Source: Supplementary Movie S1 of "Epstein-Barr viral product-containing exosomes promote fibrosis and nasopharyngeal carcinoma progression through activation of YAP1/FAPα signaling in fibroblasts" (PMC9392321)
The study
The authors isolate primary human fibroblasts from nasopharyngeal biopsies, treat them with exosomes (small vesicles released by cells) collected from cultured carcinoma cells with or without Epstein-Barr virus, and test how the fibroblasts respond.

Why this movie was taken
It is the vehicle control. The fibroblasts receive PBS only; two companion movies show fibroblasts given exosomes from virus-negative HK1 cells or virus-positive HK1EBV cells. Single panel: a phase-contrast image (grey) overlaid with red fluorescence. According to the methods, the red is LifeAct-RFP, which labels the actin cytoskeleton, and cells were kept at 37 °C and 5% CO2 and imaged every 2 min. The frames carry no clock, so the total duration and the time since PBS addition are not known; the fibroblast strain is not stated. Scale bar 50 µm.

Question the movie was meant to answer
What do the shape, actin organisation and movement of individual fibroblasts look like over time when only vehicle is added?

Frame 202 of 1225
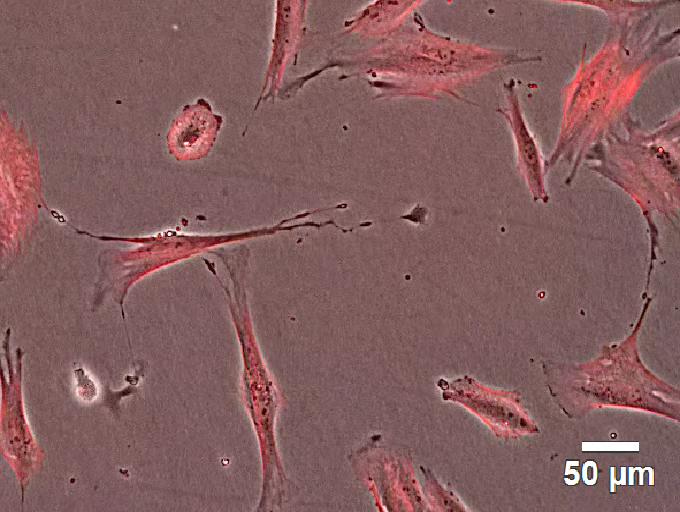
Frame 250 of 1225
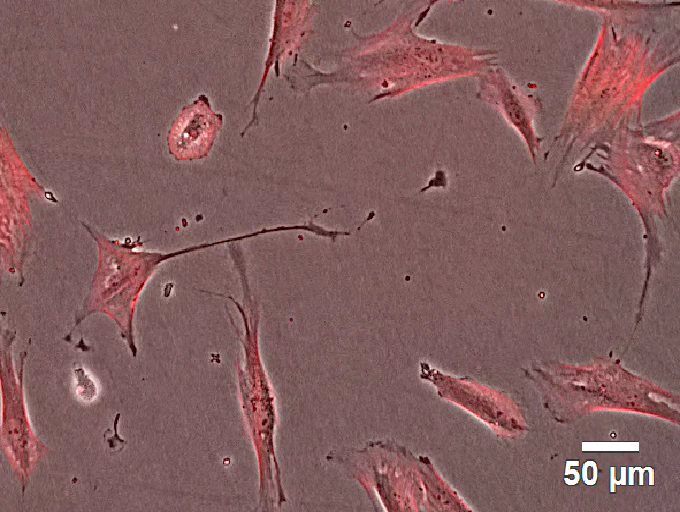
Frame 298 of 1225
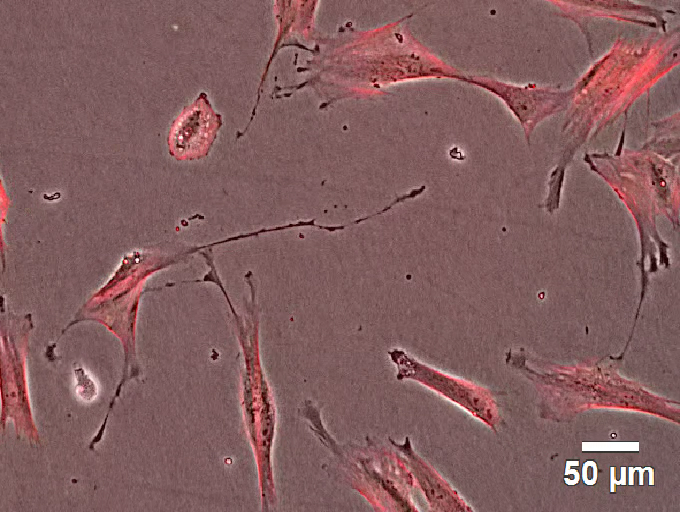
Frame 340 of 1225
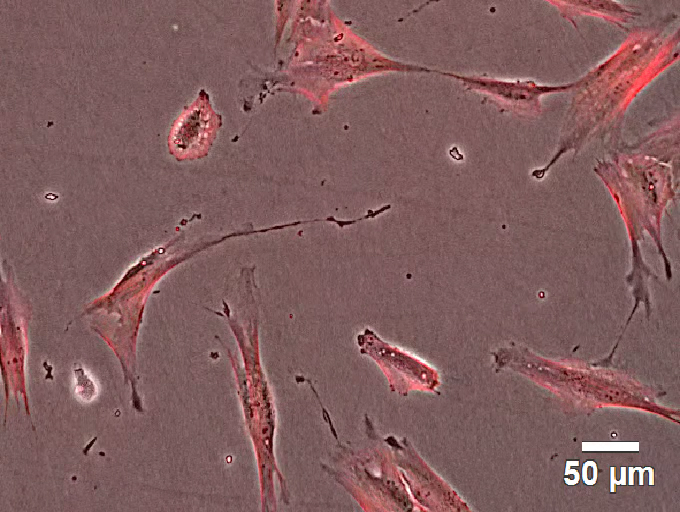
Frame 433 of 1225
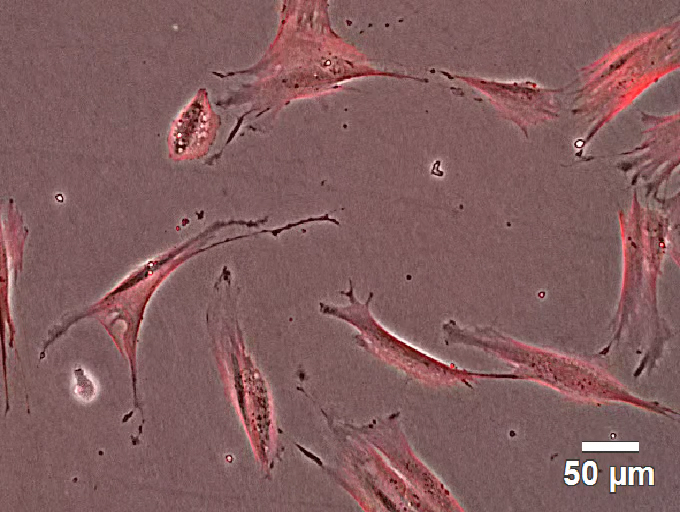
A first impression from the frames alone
A rounded, apparently cell-free fragment starts moving again after hours at rest and persists to the end. Seen: the piece that separated from the central fibroblast's first fan rounds up and stays nearly still from about frame 280 to 420. It then moves roughly 60 µm in one direction between about 420 and 490, near 0.6 µm/min at 2 min per frame, and slows. It creeps on in a similar direction and is still a compact phase-bright body at frame 1225. A fixed substrate particle does not move over the same time, so stage drift is unlikely. The notes end its story with stopping and rounding. Established: some cytoplasmic fragments without a nucleus can switch between still and crawling states. Inference: it may have re-polarised; otherwise it detached and was carried by fluid or pulled by an unresolved thread.

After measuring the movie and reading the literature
Shed cell fragment jerked back along straight line
In one movie, one small piece shed by a fibroblast crawled away, sat nearly still for about five hours, and was then displaced about 94 µm in two jumps, slow creeps and one brief reversal along one straight line; an unseen thread pulling it fits better than renewed crawling, but no thread was detected.

Two limits come first. The thread proposed below was not detected, and nothing in this movie tests cause. The finding is one fragment in one of three movies.

A central fibroblast stretches into a long thin process whose end, a small spread fan, separates while still joined by a fine thread (frames 151-235). The fan travels about 70 µm, changing shape, then becomes a compact, bright, angular body that barely moves from about frame 283 to 427. The first reader's observation holds: it then moves again and persists to the end. Drift is excluded by a fixed dot.

Tracking changes the picture of that move. It begins with two jumps, frames 427-433 and 448-454, separated by a pause and followed by decelerating creep. The net shift is 55 µm by frame 475, with a peak of at least 2.2 µm/min at the nominal interval. It then goes back about 7 µm, advances in episodes and stops near frame 1000. All 94 µm lie on one axis, 99.8% of variance. Its outward crawl was also fairly straight, 99.4%, so straightness is only modest evidence. At the jumps the outline is kept and no fan appears.

A thread whose attachments give way one by one would explain jumps, pause and creep. The piece was born on a thread; its sister fragment shows one, later broken into beads; and an untreated-cell still in Supplementary Fig. S3 shows a similar piece on a thread of about 100 µm. Against it, line profiles on the travel axis reach only the 3-23% tail of random lines, while the sister's thread scores 0 of 400; the visible tail tip stayed still; no anchor was found. I give it about 60%.

Renewed crawling (about 18%) stays open for the slow phases, where a small foot leads. Loose debris (about 15%) is disfavoured: the sister moved 1-2 px during the jumps and no other well-matched object moved with the fragment, though few of those were loose. LifeAct is too faint to help.

The companion movies gave no clear repeat, by a weak search. The paper does not report or plot the event. The nearest opened work is on blebbisomes, thread-linked pieces also shed by fibroblasts; only the kinetics of this single event are left as new. Every-frame data, a membrane dye and cutting the presumed thread would decide.

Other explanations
1. Re-polarised crawling (about 18%). For: it crawled before as a fan, nearly as straight; fragments with still and moving states are known; a small foot leads in slow phases. Against: no spread fan at the jumps, peak step about five times its outward mean of 0.45 µm/min, reversal. A mixture (passive jumps, weakly active creep) is possible.
2. Loose debris moved by flow or tilt (about 15%). For: rigid translation, no red. Against: the sister moved only 1-2 px during both jumps and no other matched object moved with it; it reverses. Most of those objects are stuck or are process tips, so a fragment loose on its own is not excluded.
3. Drift or tracking artefact (<2%): fixed dot stable; jumps visible by eye.
4. Guidance by a substrate scratch (about 3%): visible scratch has the opposite slope.

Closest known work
NEAREST: PMC11906356 (opened, passages), blebbisomes: pieces up to 20 µm without a definable nucleus, left attached to the substrate in a retraction event and joined by a nanotube until it is severed; also from human colon and mouse embryonic fibroblasts; motile apart from cells. Same: size class, thread-linked origin, persistence. Differs: blebbing defines them and is not seen here. Left as new: only the single-event kinetics (long rest, two jumps, reversal, common axis).
PMC12540046 (opened): commentary on the same.
PMC5206284 (opened, passages): keratocyte lamellipodial fragments, stationary and round or moving and crescent-shaped. Differs: no crescent at these jumps.
PMC7614879 (opened, passages): retraction fibres link mitotic cells to their former footprint. Differs: whole cells.
PMC11900186, PMC9786993, PMC11473597 (not opened; abstracts): retraction fibres and migrasomes.

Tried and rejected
Stage drift (fixed dot). Field-wide flow at the jumps. Pull by the visible parent tail tip: stationary. Kymograph: no cell edge matched all episodes by eye. Scratch guidance: wrong slope. LifeAct burst: none measurable. Thread detection: not significant, although the sister's was recovered. Earlier argument that the outward path was clearly curved: withdrawn, it is 99.4% linear. Template correlation as proof of rigidity: withdrawn, the crawl scores alike. Automated repeat search: no output first, then unspecific.

